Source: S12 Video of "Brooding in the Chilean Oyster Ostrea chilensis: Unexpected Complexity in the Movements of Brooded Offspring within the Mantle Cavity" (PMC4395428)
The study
The authors put an endoscope into the mantle cavity of living adult oysters, brooding and non-brooding, to film how food particles and brooded offspring are handled by the mother's gills and labial palps (paired organs near the mouth where particles are sorted before ingestion).

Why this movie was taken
It belongs to the observations of the labial palp region in females brooding early embryos (no shell or very early shell, 2-4 weeks of incubation, mean size about 275 µm, non-swimming); a companion movie covers veligers. The 2.5 mm endoscope tip enters through a hole cut in the shell; light is cold white xenon, with no stain or fluorescent marker. Oysters were in seawater at 17-18°C with Isochrysis microalgae; red plastic particles (2-10 µm) were sometimes added, but whether they were here is not stated. Single circular endoscope view on black; an opening label names the embryos and female palps but does not point to them. No clock or scale bar; frame interval and playback speed are not stated, and many frames are repeats.

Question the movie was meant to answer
How do the mother's palps and the embryos, with any attached mucus, interact in this region?

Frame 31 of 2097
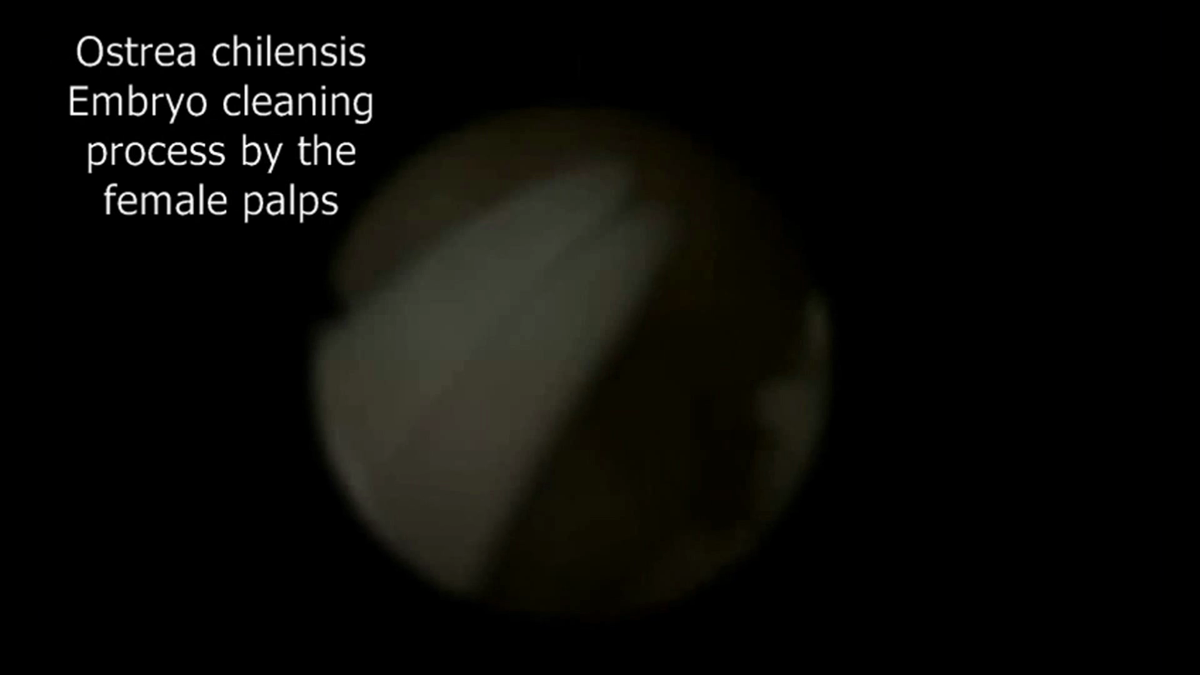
A brooding Chilean oyster holds her offspring in the mantle cavity, where they share space and water with her feeding machinery. In oysters generally, gill cilia drive the current and capture particles, which travel in mucus along the gill tracts to the labial palps, paired flaps flanking the mouth. The palps' ridged, ciliated inner faces sort this material, passing some to the mouth and rejecting the rest in mucus as pseudofaeces. These early embryos, about 275 µm across, cannot swim, so currents, cilia and mucus must carry them. The mother therefore has to handle objects far larger than algal cells without swallowing or expelling them, and embryos snared in mucus could foul or clump. The movie asks whether the palps work on embryos and any attached mucus; "cleaning" is the authors' interpretation, still to be tested here.

At this moment a broad, pale, tapering tissue projects into the dark cavity, with a seam along its length that opens into a cleft near the tip. It is probably a pair of apposed palp lamellae, though a gill or mantle fold is not excluded in so dim a view. No embryo, mucus strand or ciliary ridge can be resolved yet, so neither transport nor contact can be judged.

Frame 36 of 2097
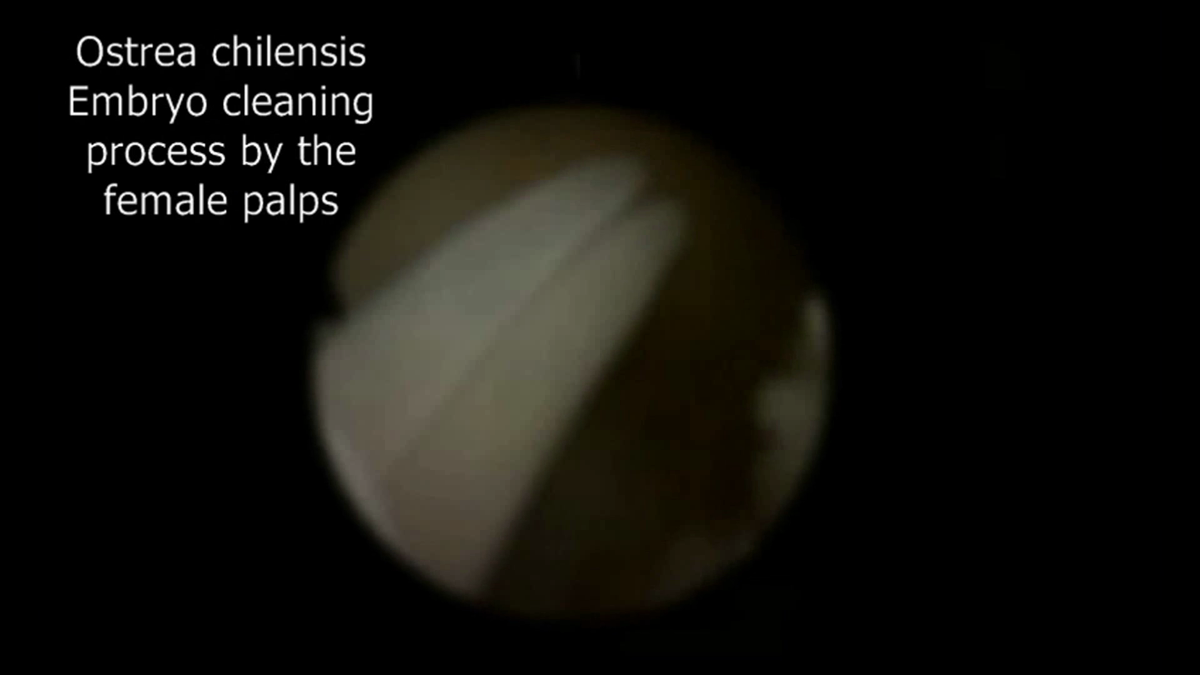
The palp lamellae, if that is what they are, hold still over this interval. The brightening is probably a video fade-in or an exposure change, since the whole view lightens together, so it does not report a tissue response.

The better light does strengthen the earlier reading of two apposed flaps. The seam can now be followed far down toward the base, and each flap ends in its own rounded, free tip. The exposed surfaces look smooth, which would fit the outer faces of a closed palp pair: in oysters the ridged, ciliated sorting surfaces face each other, so here they would be hidden inside the seam. Blur could also conceal fine ridges, however, and a gill or mantle fold remains possible.

No embryo or mucus strand can be identified on the flaps or in the cleft. The pale material across the cavity is still unidentified, and no handling can be claimed yet.

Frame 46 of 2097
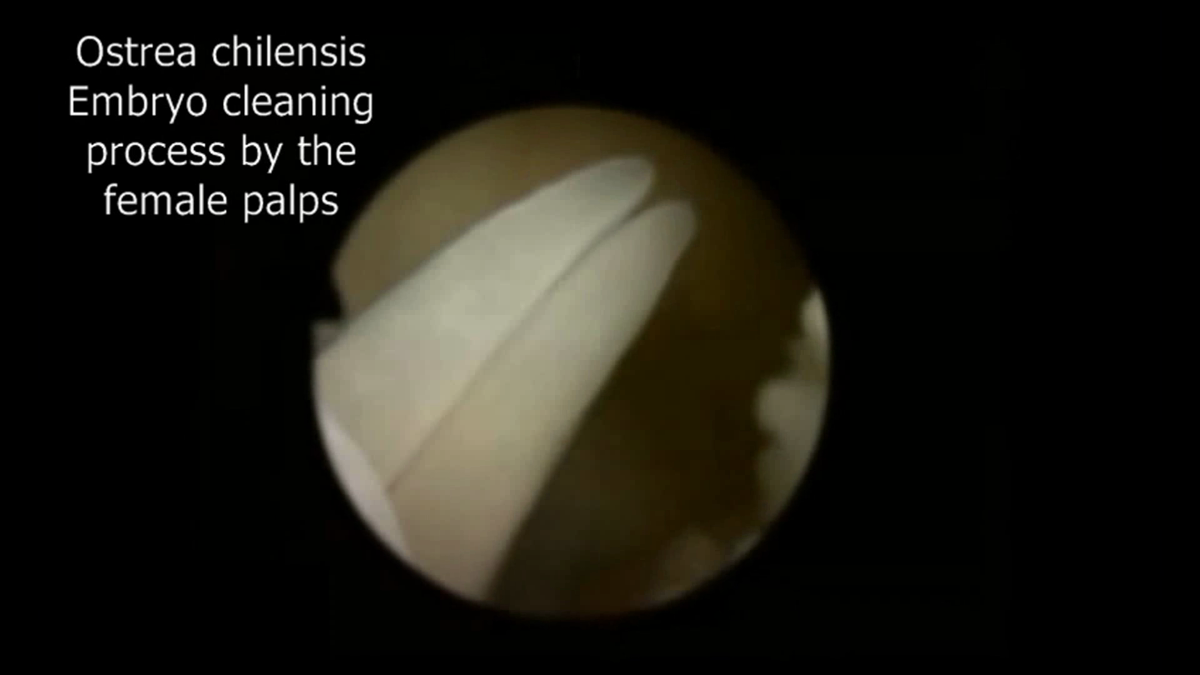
The flaps stay closed along most of their length, parted only at their free tips, and show no clear stroke or contact. The tips seem to lie very slightly farther into the cavity, but dim edges becoming visible as the view brightens could explain that, so it is not evidence of muscular movement.

The clearer light weakens the concern that blur was hiding ridges, because the exposed faces still look smooth while the seam is sharp. This fits the outer faces of palp lamellae, with any sorting surfaces hidden between them, although the identification remains provisional. Near the base, the seam meets another pale fold, possibly a further lamella, since oysters have four; gill or mantle is also possible.

Across the cavity, the pale material now shows rounded lobes. They could be clumped embryos or a scalloped tissue margin, and without a scale or independent movement I cannot tell which. None touches the flaps, so cleaning is not yet shown.

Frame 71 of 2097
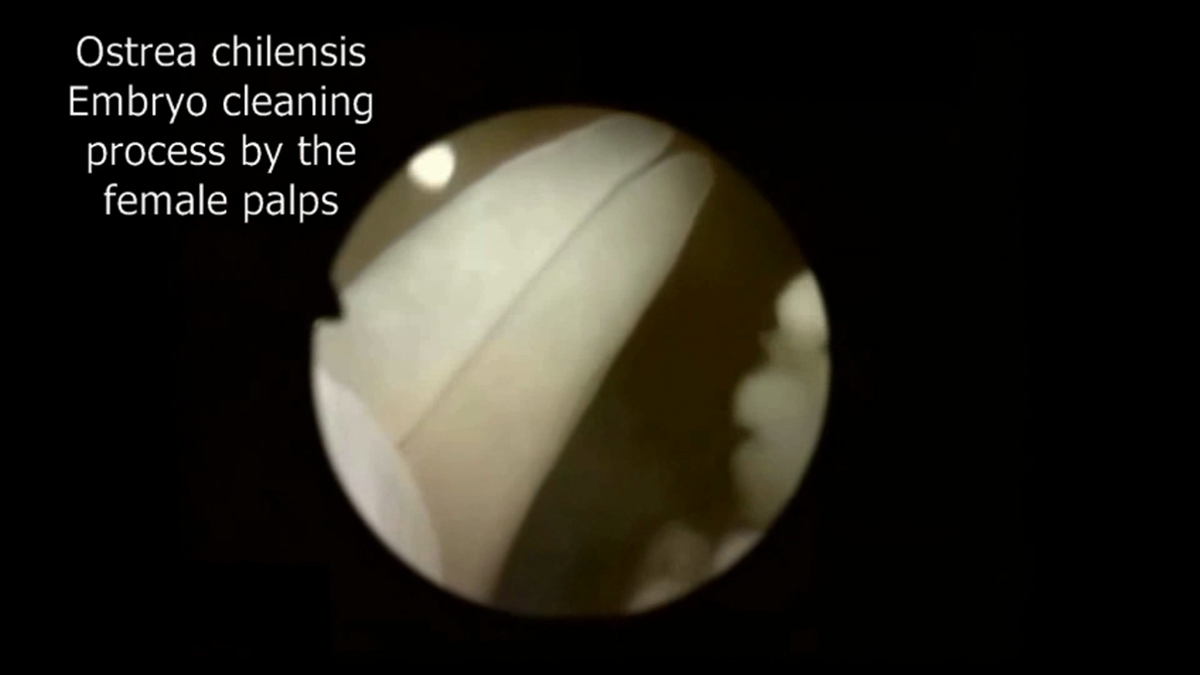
The mother's cavity now holds what is probably a free embryo: a solitary, bright, rounded body that comes into view beside the flaps late in the interval. It appears much faster than the flaps shift. Since these embryos cannot swim, water flow would have to carry it, although its path is not visible and a bubble or lens glint is not excluded. A clear gap separates it from the flap, so no contact has occurred.

The flaps now lie visibly farther toward the edge of the view, a displacement the earlier note could not separate from the brightening. They move as a unit with the seam still closed and the basal fold shifting too, which suggests whole-tissue or endoscope movement rather than a palp stroke.

Opposite, the lobed mass also shifts and exposes more of its rounded units. Some are roughly comparable in apparent size to the free body, modestly favouring clumped embryos, but unknown depth limits that comparison. Neither mucus nor cleaning is evident.

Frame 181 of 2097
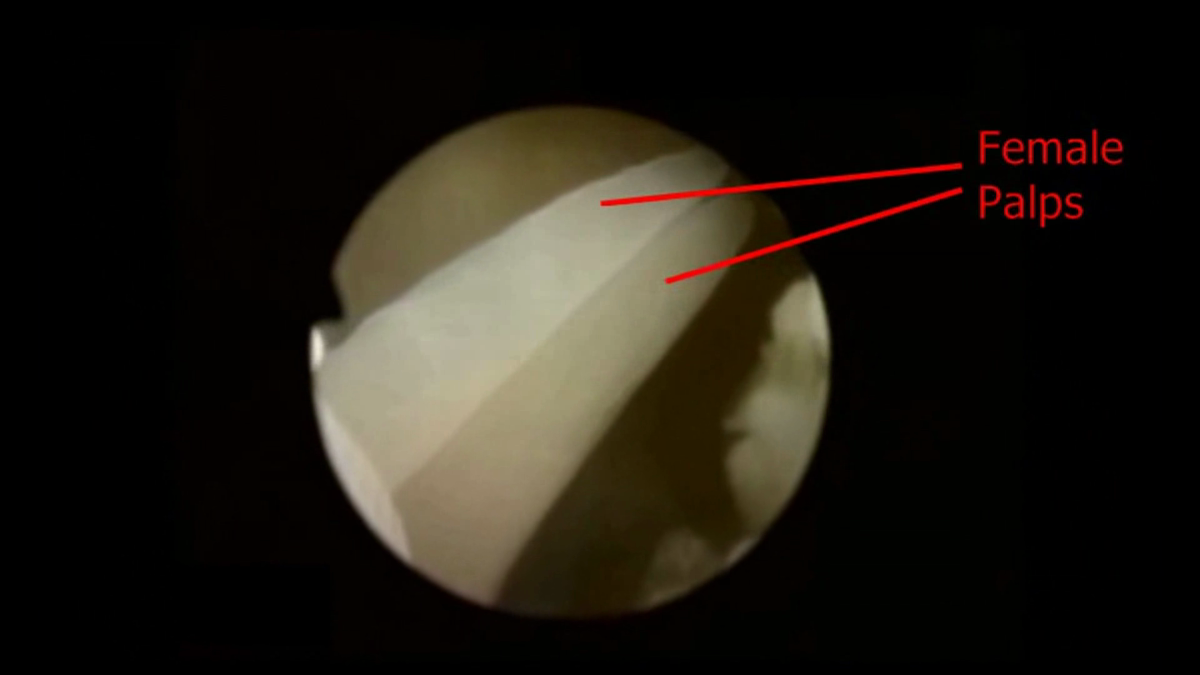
The mother's palps are slowly leaning across the cavity as a pair. The authors' label names both flaps as palps, which settles the earlier doubt about gill or mantle. Their free ends swing gradually toward the lobed mass, narrowing the dark gap, while that mass hardly moves. Such uneven displacement favours real palp bending, probably by muscle within the palps, over endoscope drift alone, though some tilt of the view could contribute. The cleft near the tips also narrows and the seam becomes a step in shading, as if one palp now partly overlaps the other.

Two probable embryos pass far faster, and both take readable paths. The free body moves baseward beside the farther palp and is soon gone. A second comes in beyond the tips, drifts down to the lobed mass and stops against it, so at least one embryo can come to rest there. Both fit carriage by water currents, since embryos cannot swim. A third bright body creeps into view near the base and stays there, so not everything in this water moves fast. None is visibly held by the palps, and no mucus is resolved, so cleaning remains undemonstrated.

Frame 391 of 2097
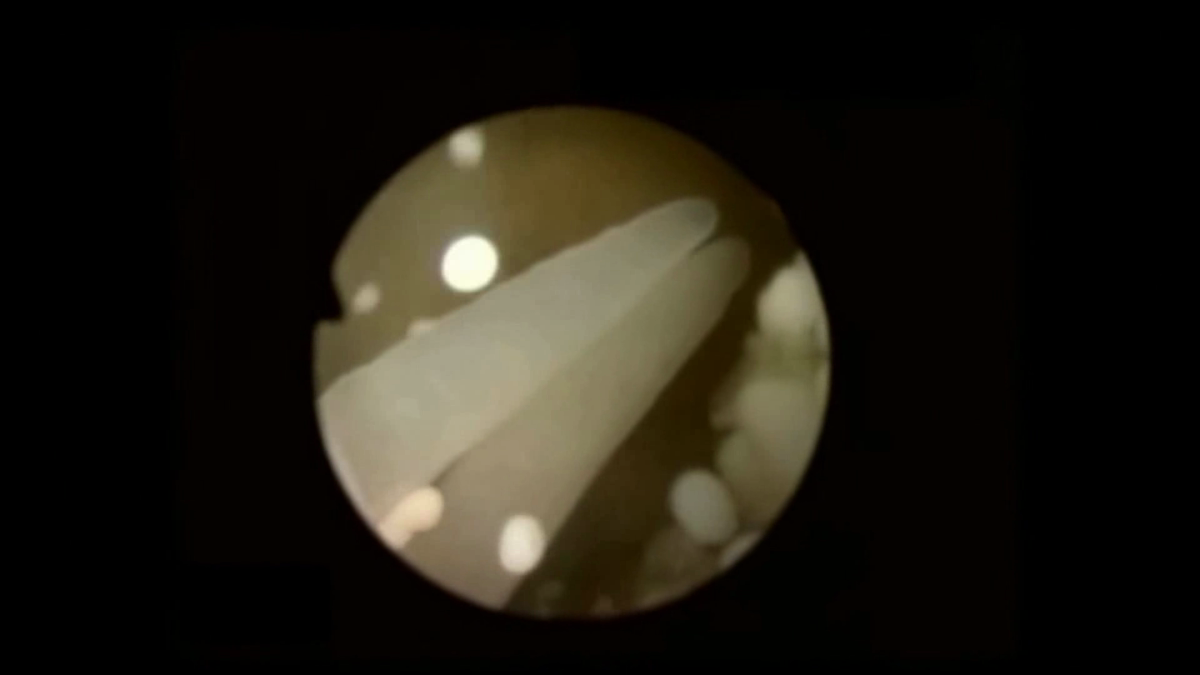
The mother's palps are now taking a probable embryo in between them, the first handling the movie shows. A rounded body emerges at the base of the seam, advances slowly along it toward the tips, then sinks in until only a sliver shows, and finally disappears. Its steady path along the seam, unlike the scattered bodies passing in the water, suggests transport by cilia on the hidden inner faces, perhaps with mucus, though neither is resolved and muscle could help. Once it is hidden, I cannot tell whether it is sorted, cleaned or released.

Many similar rounded bodies drift around the palps, strengthening their identification as embryos. One crosses in front of both palps without entering the seam, so being near the palps does not guarantee capture. The palp tips part again while both palps shift, so the earlier narrowing of their cleft was reversible.

Just before the end the whole scene changes in a single step, probably because footage is missing. One or two bodies then lie at the seam's base, but whether they arrived as the first one did was not filmed.

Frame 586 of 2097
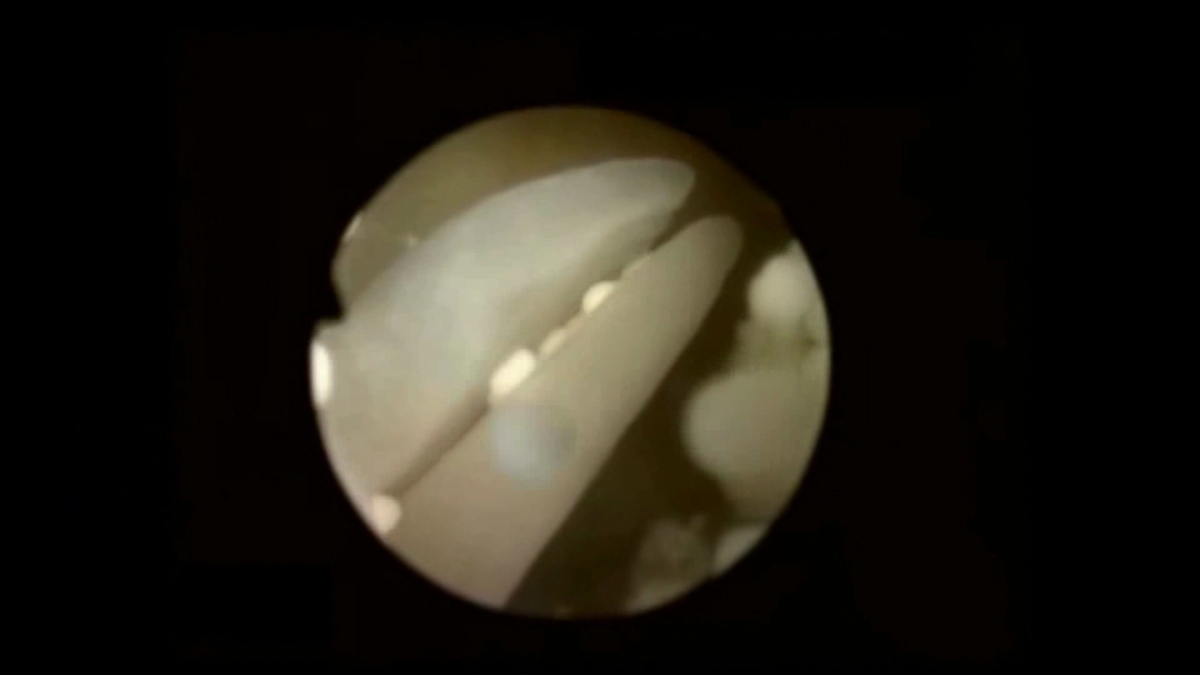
The mother's palps are now carrying embryos in single file along the cleft between them. The train, which the authors label as aggregated embryos, enters at the base and advances steadily toward the tips with its members mostly touching. This repeats the earlier single-embryo route and strengthens the case for a transport tract, probably driven by cilia on the inner faces. Shared travel fits a mucus string, but no mucus is resolved and crowding in a narrow groove could also align them. A trailing embryo becomes separated midway, so any link to it is loose or absent.

The cleft opens ahead of the leading embryo, and by the end one palp bows away from the other. That favours muscular parting over simple wedging, although both may contribute. The train's advance appears to slow, and several embryos become partly hidden beside the nearer palp, perhaps by sinking deeper or by the palps tilting. None visibly leaves at the tips, so whether they are being cleaned, separated or ejected remains open.

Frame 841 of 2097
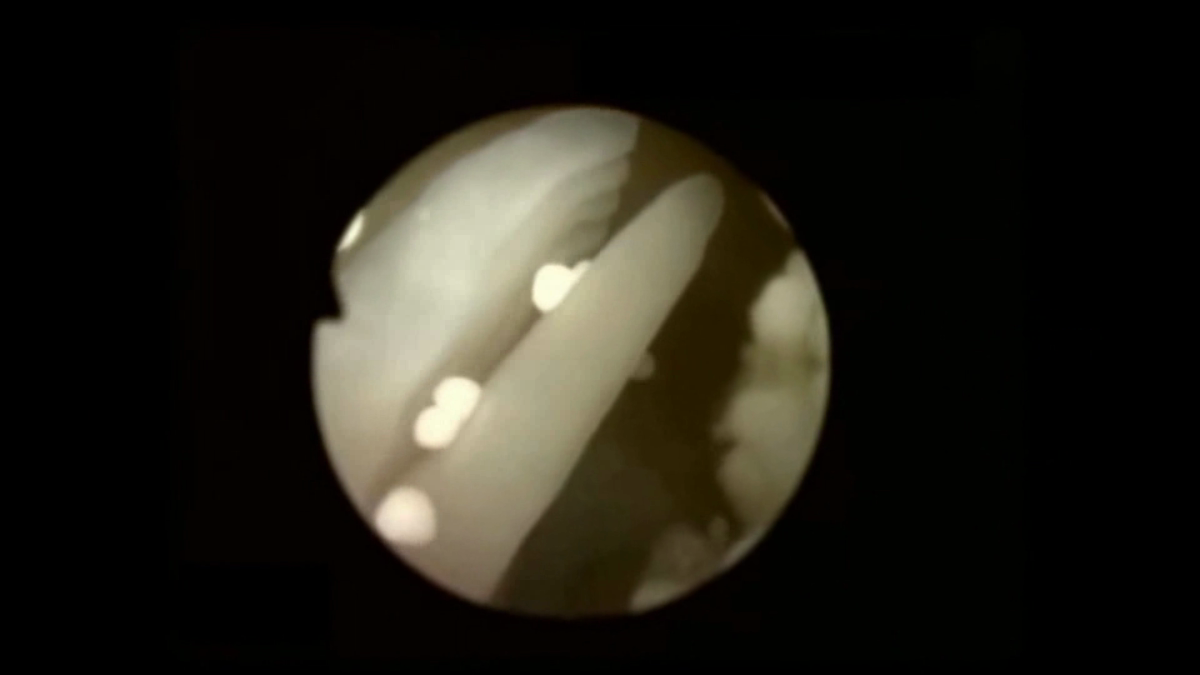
The mother's palps keep working as a conveyor: successive batches of embryos enter the cleft at its base, line up towards the tips and become partly hidden as they go. Midway the palps press together and cover much of the row; later they part and fresh arrivals stand fully exposed, so muscle probably varies how tightly the palps hold embryos while cilia move them along. Gaps between groups argue against one continuous mucus string.

As the farther palp lifts away, its inner face shows folds near the tip, the first direct sign of the ridged sorting surface that earlier notes could only infer.

On the nearer palp's outer side, where the authors label "releasing clean embryos", about ten small, dim rounded bodies now emerge from behind that palp's edge, singly or close together. Each moves outward and baseward to the lobed mass, and none is seen going back. No such stream appeared while the first file was entering, although free embryos were already drifting past. This favours an exit behind the palp rather than at the tips, fed by embryos that entered the cleft. No embryo can be followed through, however, and water sweeping embryos from behind the palp remains possible. No mucus is seen being removed, so "clean" is still the authors' interpretation.

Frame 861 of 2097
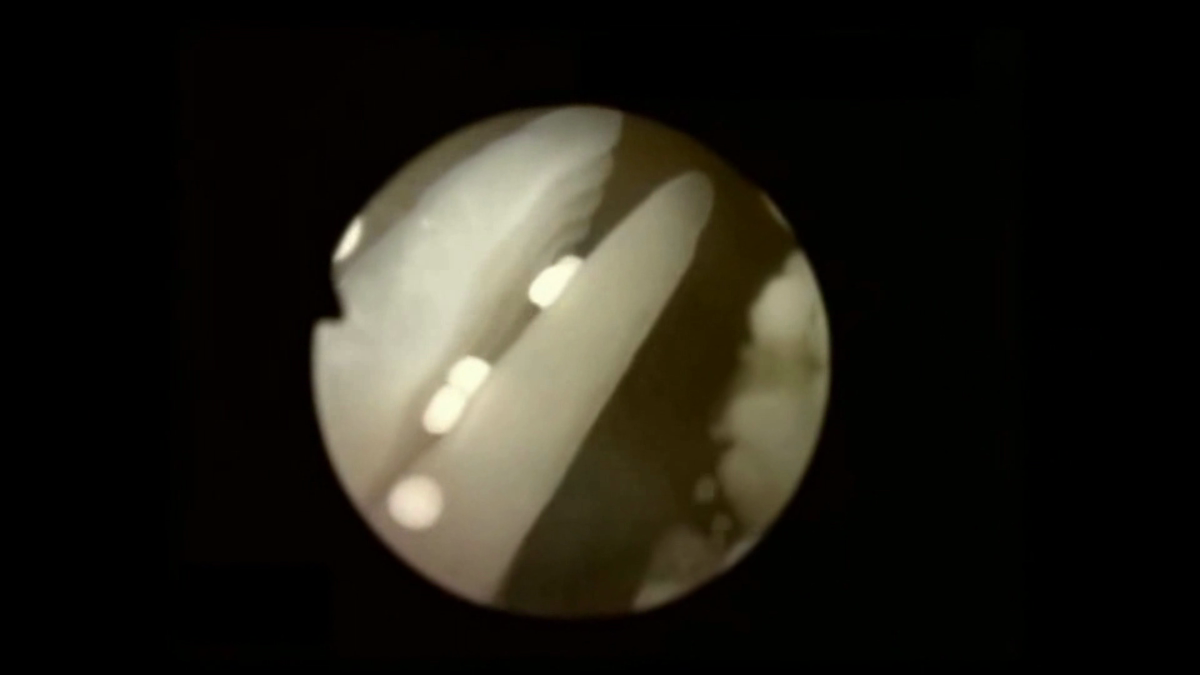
Another probable embryo is leaving the mother's palps by the outer route. The rounded body last seen at the nearer palp's outer edge separates from it and travels steadily outward and baseward across open water to the lobed mass, pausing only where frames repeat. It repeats the path of the earlier bodies and again supports the authors' "releasing" label. It still shows only one half of the route, because an embryo swept past behind the palp would emerge the same way. It carries no visible mucus, but it is too dim and small to call clean.

In the cleft, the trailing pair and the single embryo behind it creep toward the tips while the leading pair barely advances, so the gap closes. The leaders have reached the folds on the farther palp's inner face, which now stand out as a regular series of ridges as that palp tilts. Embryos may slow here because ridge cilia or the narrow cleft hold them, though neither cilia nor mucus is resolved.

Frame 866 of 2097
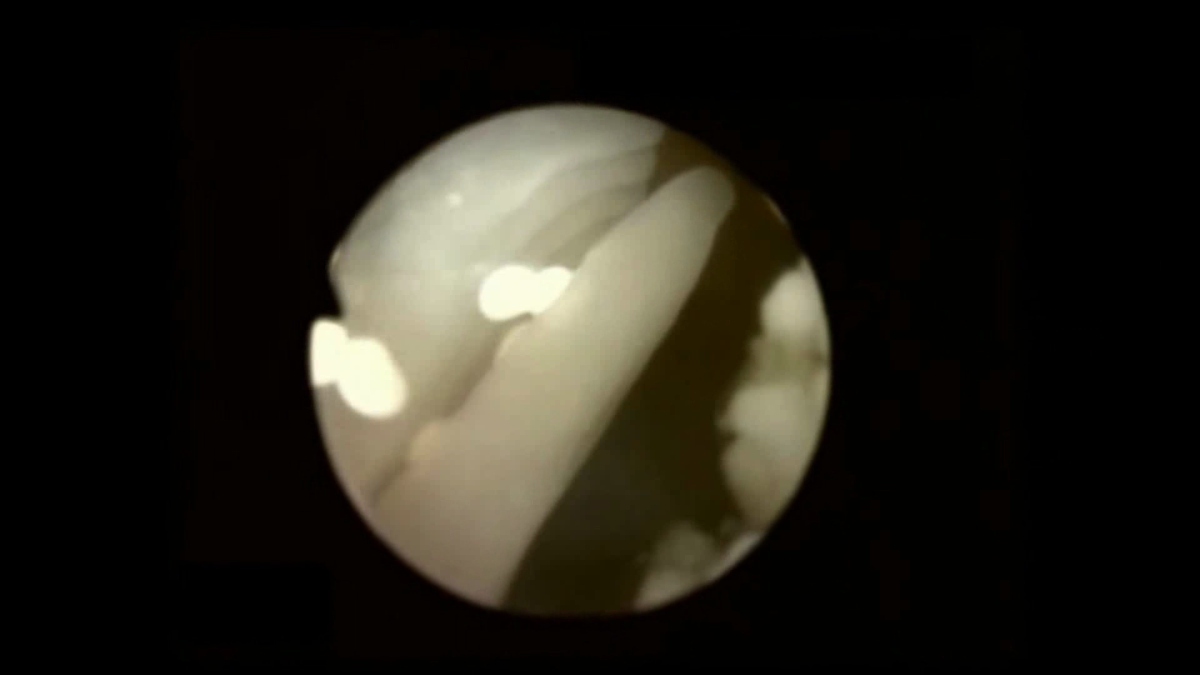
The mother's palps are now holding a touching pair of embryos across the cleft rather than in line along it, one lying over the farther palp's inner face and the other tucked against the nearer palp's edge. The whole scene changes in a single step and then stays still, so footage is probably missing. This pair could be the earlier leaders, turned and held near the ridges, or new arrivals.

The farther palp leans back and exposes more of its inner face, where the ridges look broader, supporting muscular opening of the cleft, though tilt of the view could add to it. The nearer palp's edge now bulges in two places, close to where the trailing embryos had been. These may be embryos slipped beneath the thin margin, or its own ridges seen edge-on. Two more probable embryos lie at the base of the farther palp, likely nearer the lens. No mucus, cleaning or release is visible.

